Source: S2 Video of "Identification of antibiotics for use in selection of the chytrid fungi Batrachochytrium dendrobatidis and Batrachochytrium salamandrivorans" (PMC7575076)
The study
The authors expose two amphibian-pathogenic chytrid fungi to a range of concentrations of five antibiotics, in liquid culture and on agar, to find out which could be used for genetic selection. Chytrids alternate between a sessile growing stage (sporangium) and a dispersal stage with a flagellum (zoospore), which is released from sporangia.

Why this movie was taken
It is one of two example movies for the solid-media plate assay. B. salamandrivorans (Bsal, isolate AMFP 1) zoospores were spread on half-strength TGhL agar and kept at 15°C for four days; the plate was then flooded with water and imaged. The antibiotic and dose on this plate, if any, are not stated. Transmitted white light, 10x objective, no fluorescent marker; single panel. In the paper's stills from this assay, zoospores are the small dots and sporangia are also marked. One frame per second for 20 s. Scale bar 10 µm.

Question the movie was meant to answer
Are zoospores present on this plate after one growth period, and how much activity, if any, do they show?

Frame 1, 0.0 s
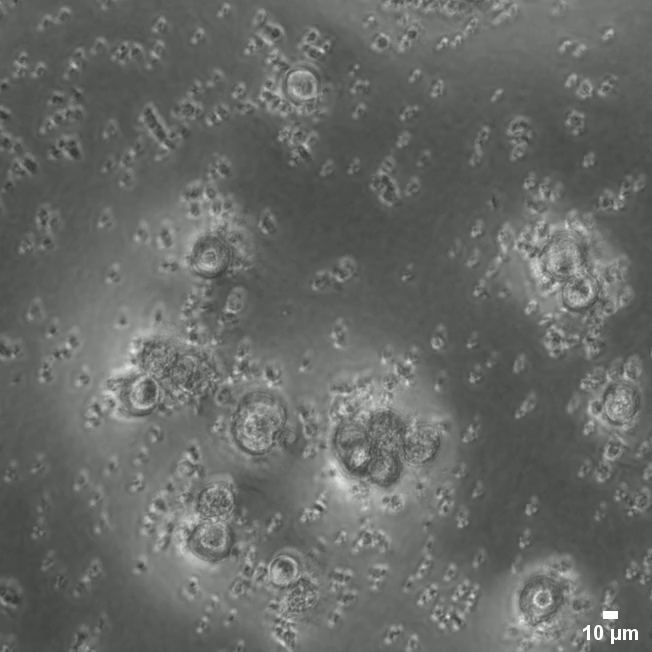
Bsal lives in two alternating forms. The walled sporangium sits still, feeds and divides its cytoplasm into many zoospores. In chytrids generally, a zoospore has no cell wall and swims with a single posterior flagellum until it settles, encysts and grows into a new sporangium. Four days after plating, this population contains both size classes: round sporangia roughly 20-35 µm across, single or in small groups, and hundreds of bodies only a few micrometres wide, the size expected of zoospores or young cysts.

At least some of the inoculum has therefore grown on this agar. Several sporangia have granular contents, which could be cytoplasm being divided into spores; others show a smooth rim around a bright centre, perhaps at another stage or partly emptied. Small cells crowd around many sporangia, as expected if they were released there and dispersed little, but they also lie far from any sporangium, where they could be released spores or original inoculum that never developed.

Flooding supplies the water zoospores need to swim, but a single moment cannot separate swimming spores from encysted or dead ones, and flagella are not resolved. With the antibiotic and dose unstated, inactivity could not be assigned to a drug.

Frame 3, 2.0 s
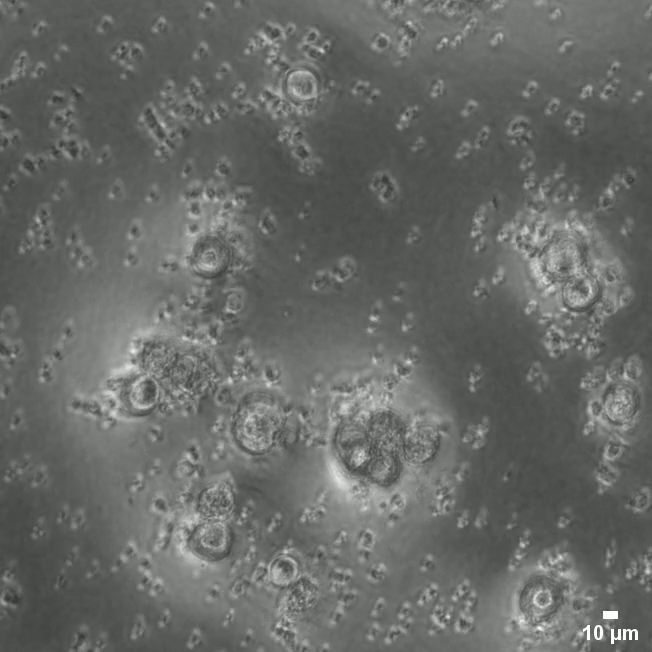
Many of the small cells are swimming zoospores, so this plate holds a live dispersal stage. From one second to the next, single cells in the open water between sporangia leave their places and others appear many micrometres away, while the sporangia hold still. Brownian motion would shift a body this size by roughly a micrometre or less in that time. A current set up by flooding could carry loose cells, but no shared direction is evident, so flagellar swimming is the better explanation. At one frame per second individual paths cannot be followed. Other small cells stay put, mainly those clumped around sporangia and in a few free clusters; they may be encysted, stuck, resting or dead.

One sporangium is also active inside. In the granular sporangium touching a small smooth-rimmed one, the grains rearrange every second within a fixed outline, while the contents of the other sporangia hold still. Mature zoospores jostling inside the wall before release would do this; loose granules jiggling in a burst or dead sporangium would look similar.

Motility after four days makes undeveloped inoculum less likely for the moving cells; they were probably released recently from sporangia here. No exit of spores is resolved in this interval.

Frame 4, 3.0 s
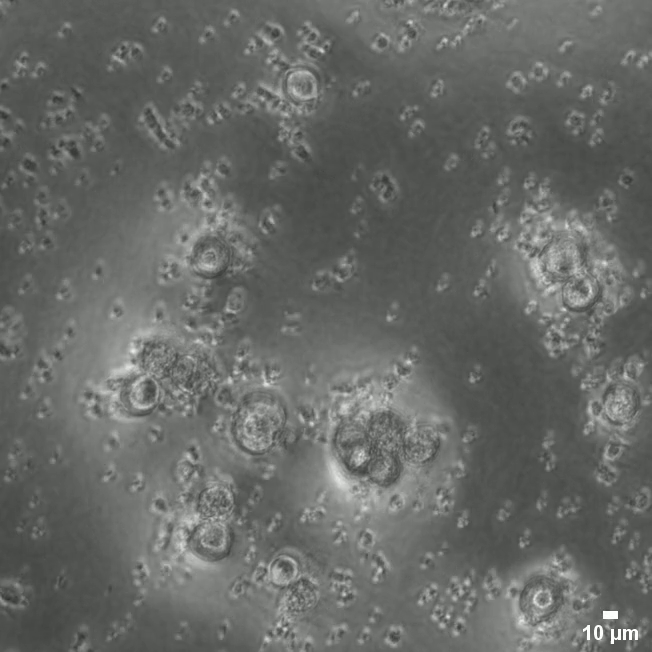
The zoospores keep swimming, as expected if flagella are driving them rather than a brief disturbance from flooding. In the open water between the four-sporangium cluster and the single granular sporangium nearby, many cells again change places within a second, with vacated spots beside newly occupied ones and still no common drift. In chytrids generally, zoospores fuel this with stored reserves, so continued motion implies living cells with energy still to spend.

Some loose groups also break up: the knot of cells just outside the four-sporangium cluster is reduced to about one cell. Such groups may be swimmers passing close together, so the stationary fraction is probably smaller than clumping alone suggested. The short chain on that cluster's edge and the cells beside the granular sporangium do hold position, consistent with attachment, encystment or death.

The sporangia keep their outlines. Only the one touching the small smooth-rimmed sporangium rearranges its contents again, probably spores moving inside it; none visibly releases spores.

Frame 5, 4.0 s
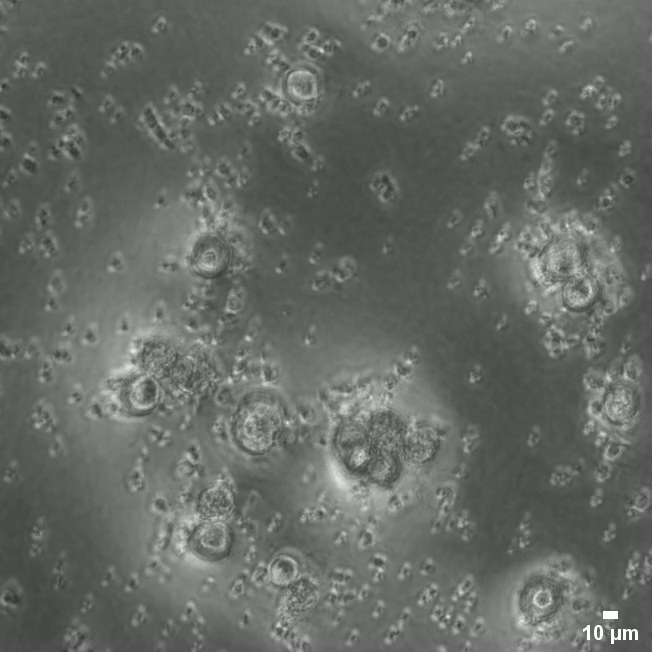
Zoospores are also moving at the edge of the crowd around the paired sporangia, so that crowd is not simply a deposit of settled cells. Within this second, the cells on its outer side, away from the smaller sporangium, rearrange: a short file of cells now reaches into open water where there were none, and several neighbours have shifted. This qualifies my earlier note that cells clumped around sporangia mainly stay put. The file might suggest discharge, but both sporangia keep their outlines and contents and no opening is resolved, so spores already outside, swimming out of or into the crowd, are the simpler explanation.

The cells packed beneath the smaller sporangium hold their places, as does a compact clump in nearby open water, while single cells around that clump come and go. A current strong enough to carry the loose cells would probably have nudged an unattached clump too, so either it is anchored to the agar or flow is weak; the scattered directions favour swimming.

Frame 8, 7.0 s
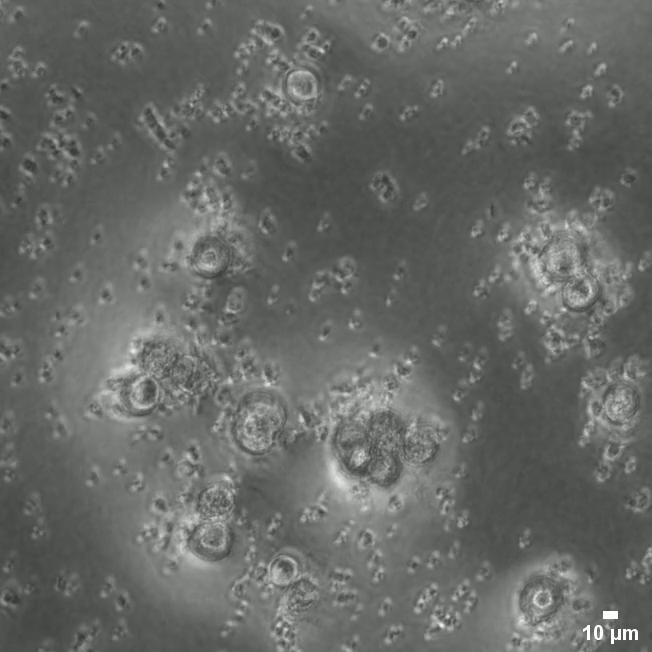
Zoospores disperse the short file beside the paired sporangia about as fast as they formed it: its outer cells are gone a second later, while a small group nearer the crowd stays through 7 s. A similar file lengthens the chain at the edge of the four-sporangium cluster at 6 s and is gone at 7 s, leaving the original chain. Lines that come and go like this fit free spores briefly passing close together, and they give no support to a sustained stream from a discharging sporangium.

Between these two groups, the open water holds visibly more cells at 7 s than at 4 s. They probably swam in from the side or from another depth, since neither group of sporangia loses visible contents. The compact free clump still has not moved after three more seconds, although single cells turn up on different sides of it. This strengthens the case for two coexisting states: actively swimming spores and cells that are attached, encysted or inactive.

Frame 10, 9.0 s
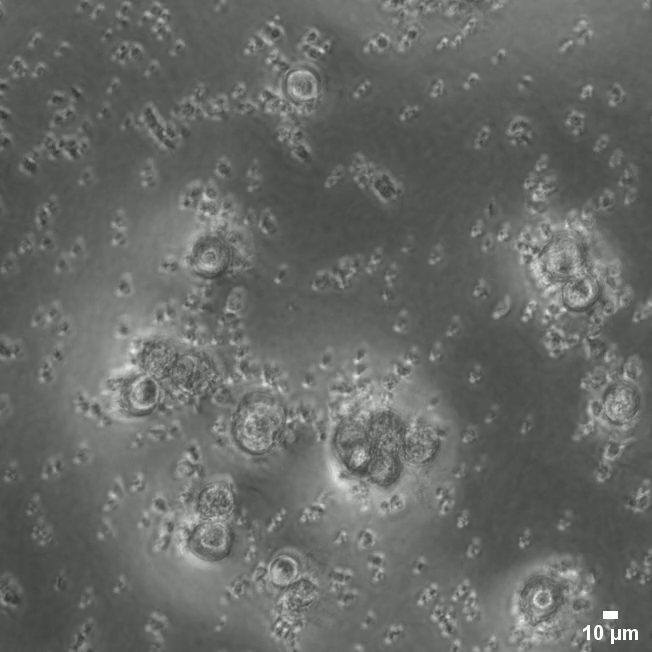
The zoospores are still swimming, and their traffic now shows that part of a crowd around a sporangium is only passing through. Around the lone smooth-rimmed sporangium with a bright centre, the cells thin out over these two seconds: several leave the open-water side and the crowd beneath it shrinks, while the sporangium itself does not change. If those spores were released there, they are now dispersing, but their origin cannot be seen.

Arrivals occur too. A compact clump in the open water between this sporangium and the pair gains loose cells on both flanks at 8 s, then a short file on one side at 9 s, while its core stays fixed. Chemical attraction could bring spores to settled cells (B. dendrobatidis zoospores swim toward sugars and amphibian mucus [PMC4660679]), but chance encounters among so many swimmers would look the same over this time.

The granular sporangium touching the small smooth-rimmed one keeps churning inside an unchanged outline, as expected of spores moving within it, yet it does not empty. The shifting counts around the lone sporangium and the clump therefore still reflect free spores, though release elsewhere on the plate cannot be excluded.

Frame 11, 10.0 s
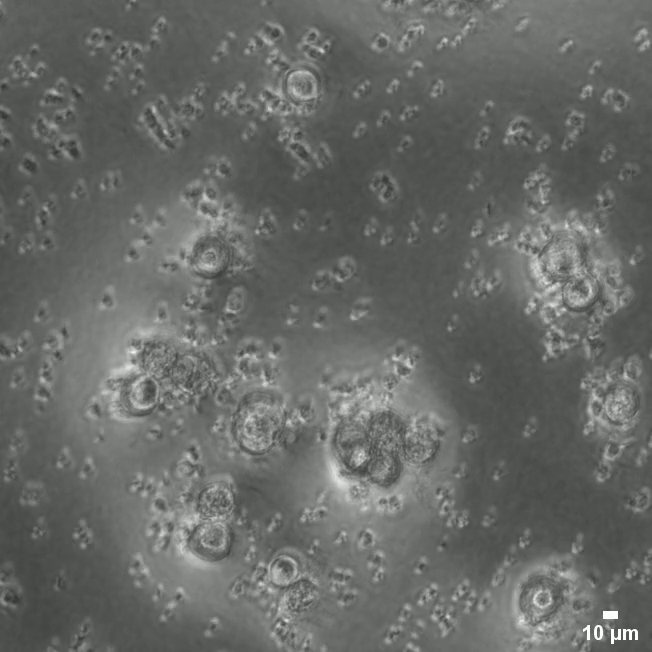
Zoospores that had gathered at the free clump between the lone smooth-rimmed sporangium and the pair did not stay: the file on its flank is gone one second later, while the clump's core holds its place. This weakens the idea from my last note that settled cells attract or capture swimmers. A brief encounter now fits better, though one clump cannot rule out attraction.

Spores are redistributing in the water around it. Several single cells now occupy water just beyond the lone sporangium that was almost empty, a loose group has appeared on the near side of the pair, and a group further toward the four-sporangium cluster has shrunk to a few cells. Simultaneous gains and losses in different directions again argue for independent flagellar swimming over a shared current, although I cannot match individual cells across the one-second gap.

The lone sporangium, the pair and the cluster keep their outlines and contents, so the newcomers were probably already free.

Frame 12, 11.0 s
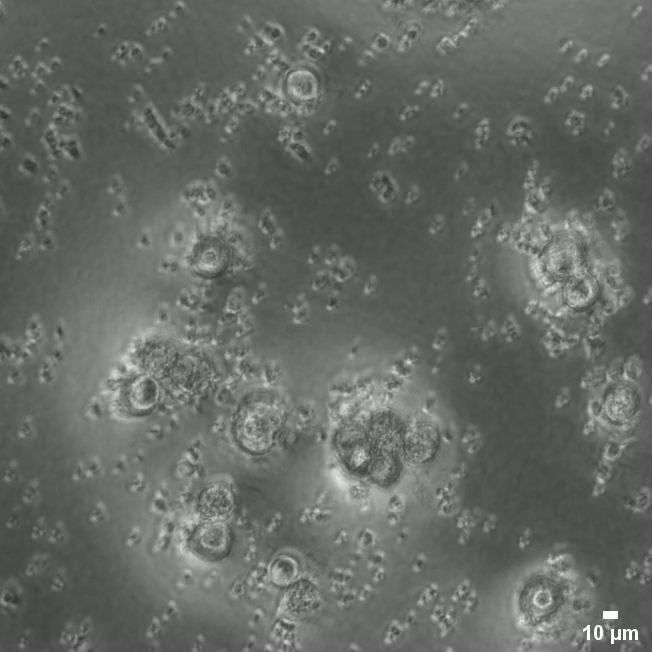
Zoospores keep swimming in and out of the crowd around the paired sporangia, and the two sporangia themselves do not change. Over this second, the cells outside the larger sporangium rearrange from a compact knot into a narrow file reaching into open water. The loose group that had appeared on the near side of the pair thins, while cells turn up beyond the crowd's far edge. The file resembles the one at 4 s, which soon dispersed, and both sporangia keep their outlines and granular contents, so it is probably another chance alignment of free spores and not discharge.

In nearby open water, most of a loose row of single cells has left. Two compact clumps there hold their positions and shape, although a single cell now sits beside one of them. Mobile and fixed cells so close together again argue against bulk flow. Whether the fixed cells are encysted, merely stuck or dead remains unknown.

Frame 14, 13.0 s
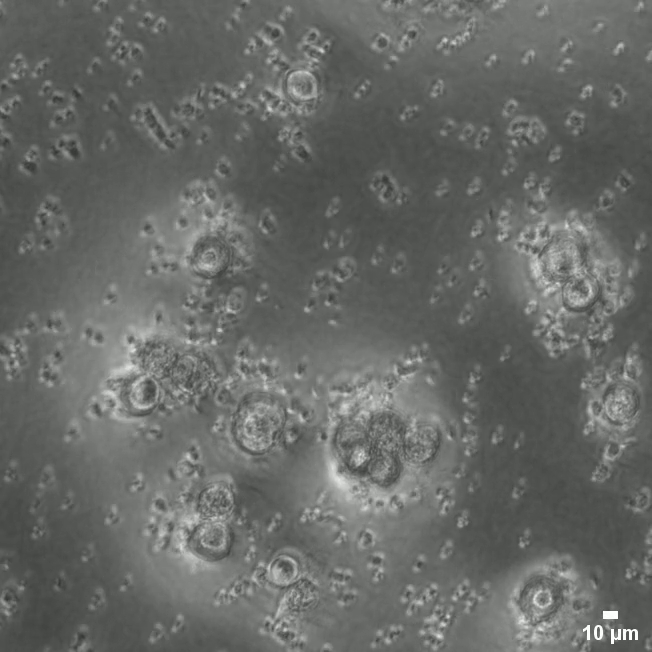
Zoospores disband the file outside the larger of the paired sporangia, supporting the earlier reading that it was a chance alignment and not discharge. By 12 s it has become a broader, looser group, and by 13 s only a few cells remain there. Meanwhile two loose groups beside the crowd at the smaller sporangium leave within one second, and several single cells spread through the water between this pair and the four-sporangium cluster. Both sporangia keep their outlines and granular contents, so free spores are probably redistributing, some perhaps arriving from another depth.

The cells packed beneath the smaller sporangium and the compact clump in open water stay in place throughout, as does the chain on the four-sporangium cluster. The same places have now held for about ten seconds while swimmers pass close by, which favours attachment or encystment over a brief pause, though dead cells stuck to the agar would look the same.

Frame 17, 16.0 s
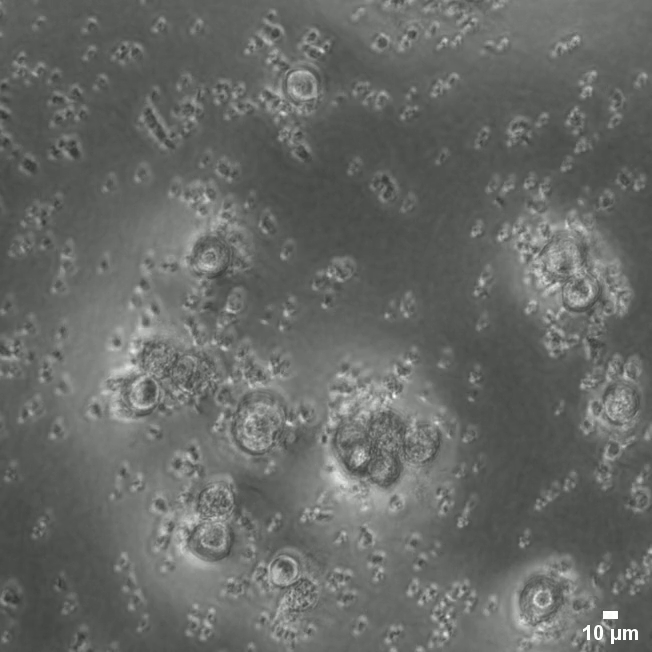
The zoospores are still swimming, and they now leave much of the water between the paired sporangia and the four-sporangium cluster. The scattered single cells there at 13 s give way to a short file beside the pair at 14 s. That file is largely gone by 15 s, and only a few cells remain at 16 s. Meanwhile, a new short file appears in water beyond the four-sporangium cluster that was almost empty at 13 s. Local loss alongside gain elsewhere fits dispersal, though some spores may also have changed depth.

Some clumps are mixed. One in open water beyond the larger of the paired sporangia loses its outer cells within a second but keeps its core, so swimmers probably gather briefly around settled cells. The other compact clump holds, as do two cells just outside the larger sporangium, which suggests attachment; whether they are alive is unresolved. No sporangium visibly empties.

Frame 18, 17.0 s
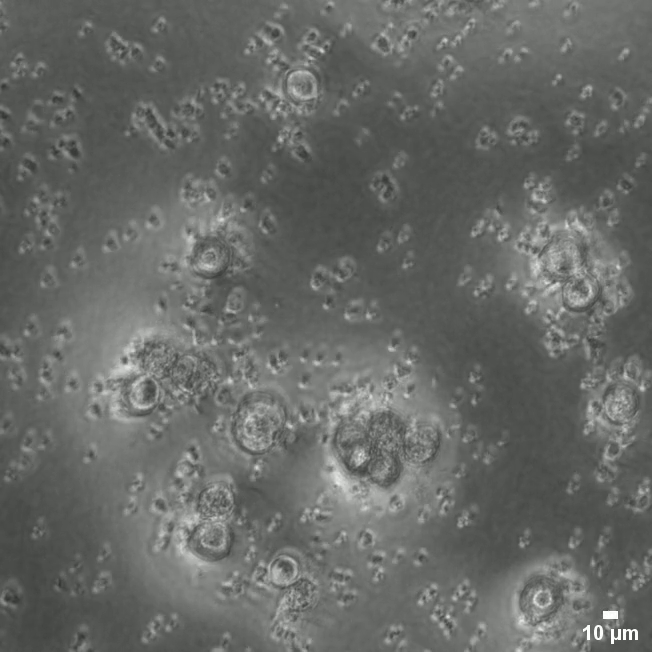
Zoospores are still swimming 17 s into the recording, so their motility is sustained and not a short burst. Within this second, the loose row outside the larger of the paired sporangia gives way to a tighter group, while part of the crowd on that sporangium's flank thins. The short file that had appeared beyond the four-sporangium cluster is already gone, and a new row of single cells lies between that cluster and the single granular sporangium. Such brief groupings fit free spores crossing paths better than discharge, as all these sporangia keep their outlines and contents.

In the open water near the pair, one compact clump stays fixed as its neighbouring cell leaves and another appears on a different side; a second keeps its core but gains cells on its flank. The cells packed beneath the smaller sporangium also hold. Swimmers therefore still pass among cells that are probably attached or encysted, though these could be dead.

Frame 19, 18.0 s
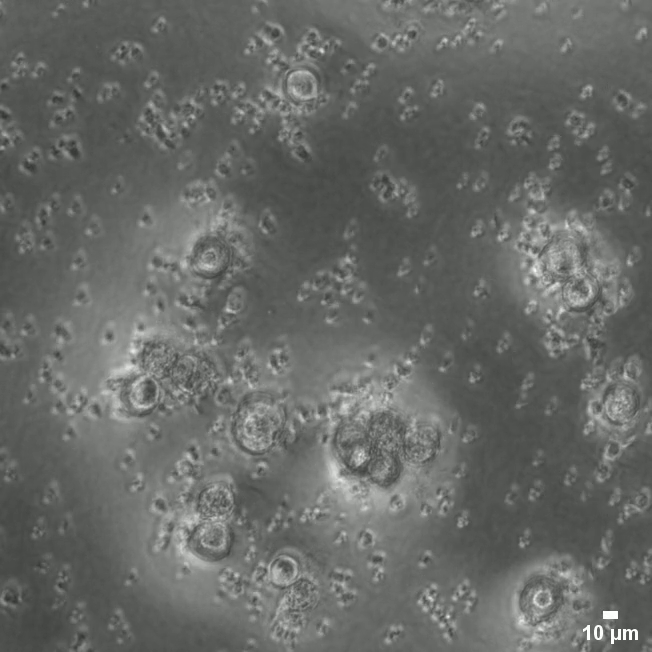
Zoospores are returning to water they had largely left: several single cells again occupy the space between the paired sporangia and the four-sporangium cluster. The loss I described at 16 s was therefore a temporary fluctuation and not lasting dispersal, as expected if free spores swim independently and also change depth.

Around the lone smooth-rimmed sporangium, groupings turn over just as fast. The free clump between it and the pair keeps its core but gains a short file on one flank, while a neighbouring clump keeps its core as the group beside it disappears and single cells turn up nearby. Opposite changes at fixed cores fit chance encounters better than steady attraction.

The row between the four-sporangium cluster and the single granular sporangium has gone within a second. A file now reaches outward from the cluster's edge, but its sporangia keep their outlines and contents, so discharge remains unsupported.

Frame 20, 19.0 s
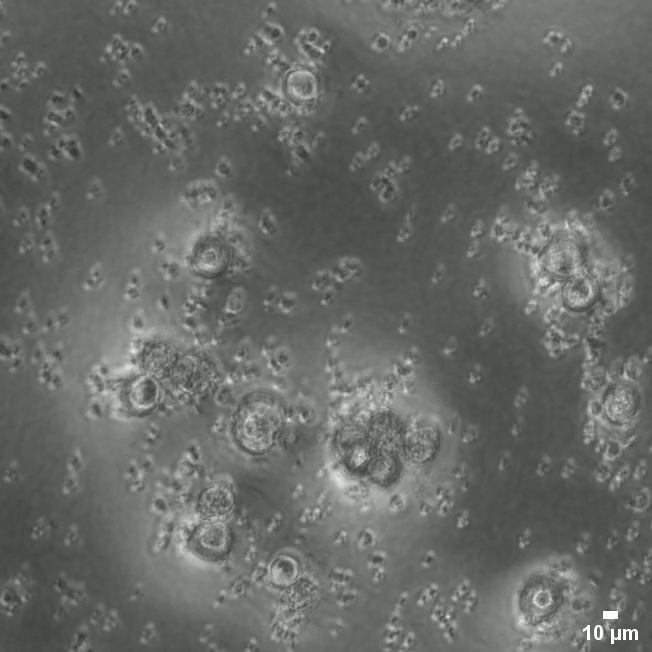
Zoospores are still swimming at 19 s, and about as many cells change places each second now as at the start; a change in speed could still be missed at one frame per second. The file that reached outward from the four-sporangium cluster has lost its outer cells within a second, while a different line of cells appears at another part of that cluster's edge. The loose group in nearby open water shrinks to a few tight clusters. Outside the larger of the paired sporangia, single cells give way to a small group. The free clump near the pair keeps its core but has swapped loose cells from one flank to another, and the cells beneath the smaller sporangium hold.

The granular sporangium touching the small smooth-rimmed one still churns inside its wall, so it probably holds living spores, but no sporangium has visibly emptied. Most motile spores were therefore probably released earlier.

For the assay, this plate carries abundant, active zoospores beside grown sporangia, which suggests that Bsal completed its cycle here; in culture at 15°C the cycle takes up to five days [PMC4660679]. Any drug present did not abolish motility, but without the dose or a drug-free control, partial inhibition cannot be judged.

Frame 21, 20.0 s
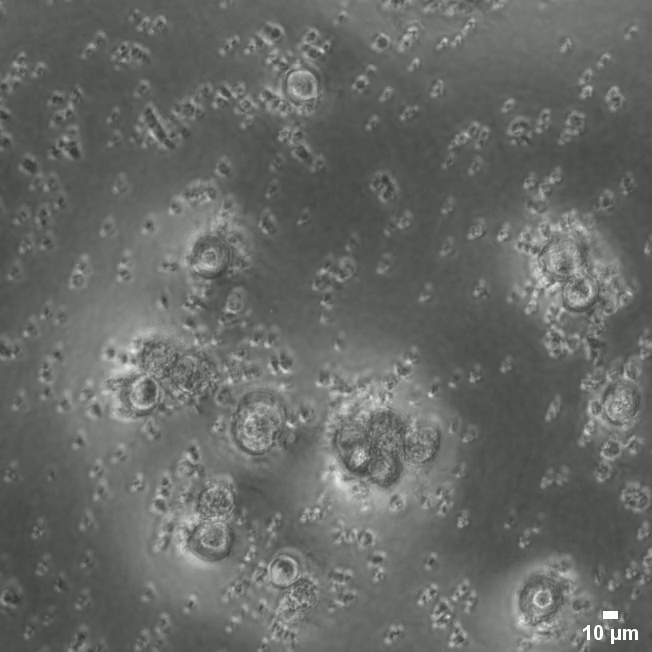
Zoospores are still relocating in the final second, so motility lasts the whole recording. Outside the larger of the paired sporangia, a group at its flank thins to a few separate cells, while a new row of cells gathers in open water farther out. A short line also forms beside the smaller sporangium, and the line at the four-sporangium cluster's edge at 19 s has largely gone. Gains and losses in different places still fit independent swimming.

The compact free clump loses its neighbours on one flank and gains loose cells on another, yet its core holds, as do the cells beneath the smaller sporangium. These are probably attached or encysted, though dead cells remain possible.

Both paired sporangia keep their outlines and contents, so no release is visible there. The granular sporangium touching the small smooth-rimmed one rearranges its contents once more inside a steady wall, so its activity, like the swimming, has lasted the full 20 s. Spores moving inside a mature sporangium are the best explanation, but single spores cannot be made out in it.

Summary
Bsal alternates between a walled, stationary sporangium, which feeds and divides its contents into spores, and a wall-less zoospore, which in chytrids swims with one posterior flagellum until it encysts. After four days on agar, both size classes were present at 0 s. Throughout the 20 s, many small cells changed places every second, with gains and losses in different directions and no common drift. Most displaced cells that could be matched statistically lay within about 50 µm of their place one second earlier. This is best explained by flagellar swimming, although flagella and individual paths were not resolved. Short files and loose groups beside sporangia formed and dispersed within seconds (4–7 s, 11–13 s, 18–20 s), so they were probably passing swimmers. Water between the paired sporangia and the four-sporangium cluster thinned out by 16 s, then refilled by 18 s. Compact clump cores and cells packed beneath the smaller paired sporangium held position throughout; they may be encysted, stuck or dead. One granular sporangium, touching a small smooth-rimmed one, churned inside a fixed outline for the whole recording, probably with spores moving in it, while the contents of the other sporangia stayed still. No sporangium visibly emptied, so most swimmers had probably been released earlier.

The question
Yes: zoospores are present and many are active. The movie answers this clearly for presence and motility, but only partly for how much activity. Small cells of zoospore size are abundant at 0 s, and they repeatedly relocate while sporangia and some clumps stay fixed; the fixed bodies and scattered directions make stage movement or bulk flow poor explanations. About as many cells are displaced at the end as at the start. In the companion movie of a plate scored as zero growth, practically no cell changes place over the same time, so this plate is plainly different. The motile fraction, individual speeds and any slowing cannot be measured reliably at one frame per second, and still cells cannot be sorted into encysted, resting or dead. Without the drug, dose or a drug-free control, neither antibiotic sensitivity nor resistance can be inferred.

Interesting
1. Swimming and fixed small cells coexist within micrometres. The fixed cells might be encysting beside their parents, giving both local growth and dispersal. I am confident that both behaviours exist, but not what state the fixed cells are in. Wall staining (calcofluor white), a viability dye and hours of time-lapse would separate cysts from dead or stuck cells.

2. Sporangia differ side by side: one is granular and churning, other granular ones are still, and others have a smooth rim and bright centre. Development may be asynchronous, which would spread spore release over time. Bsal cultures do form mature sporangia filled with motile spores [PMC8602665], and in Batrachochytrium spores leave when a discharge plug dissolves [PMC4660679]. I am confident that the contents move, and moderately sure that they are spores, because loose granules in a dead sporangium could also jiggle. Faster, higher-magnification imaging until it empties, with a viability dye, would decide.

3. Some sporangia touch, including a pair and a group of four. They could be one colonial thallus, a minority form of Bsal in culture [PMC4660679], or spores that settled together. I cannot tell which. Tracking from single settled spores, or mixing two labelled strains and looking for mixed groups, would decide.

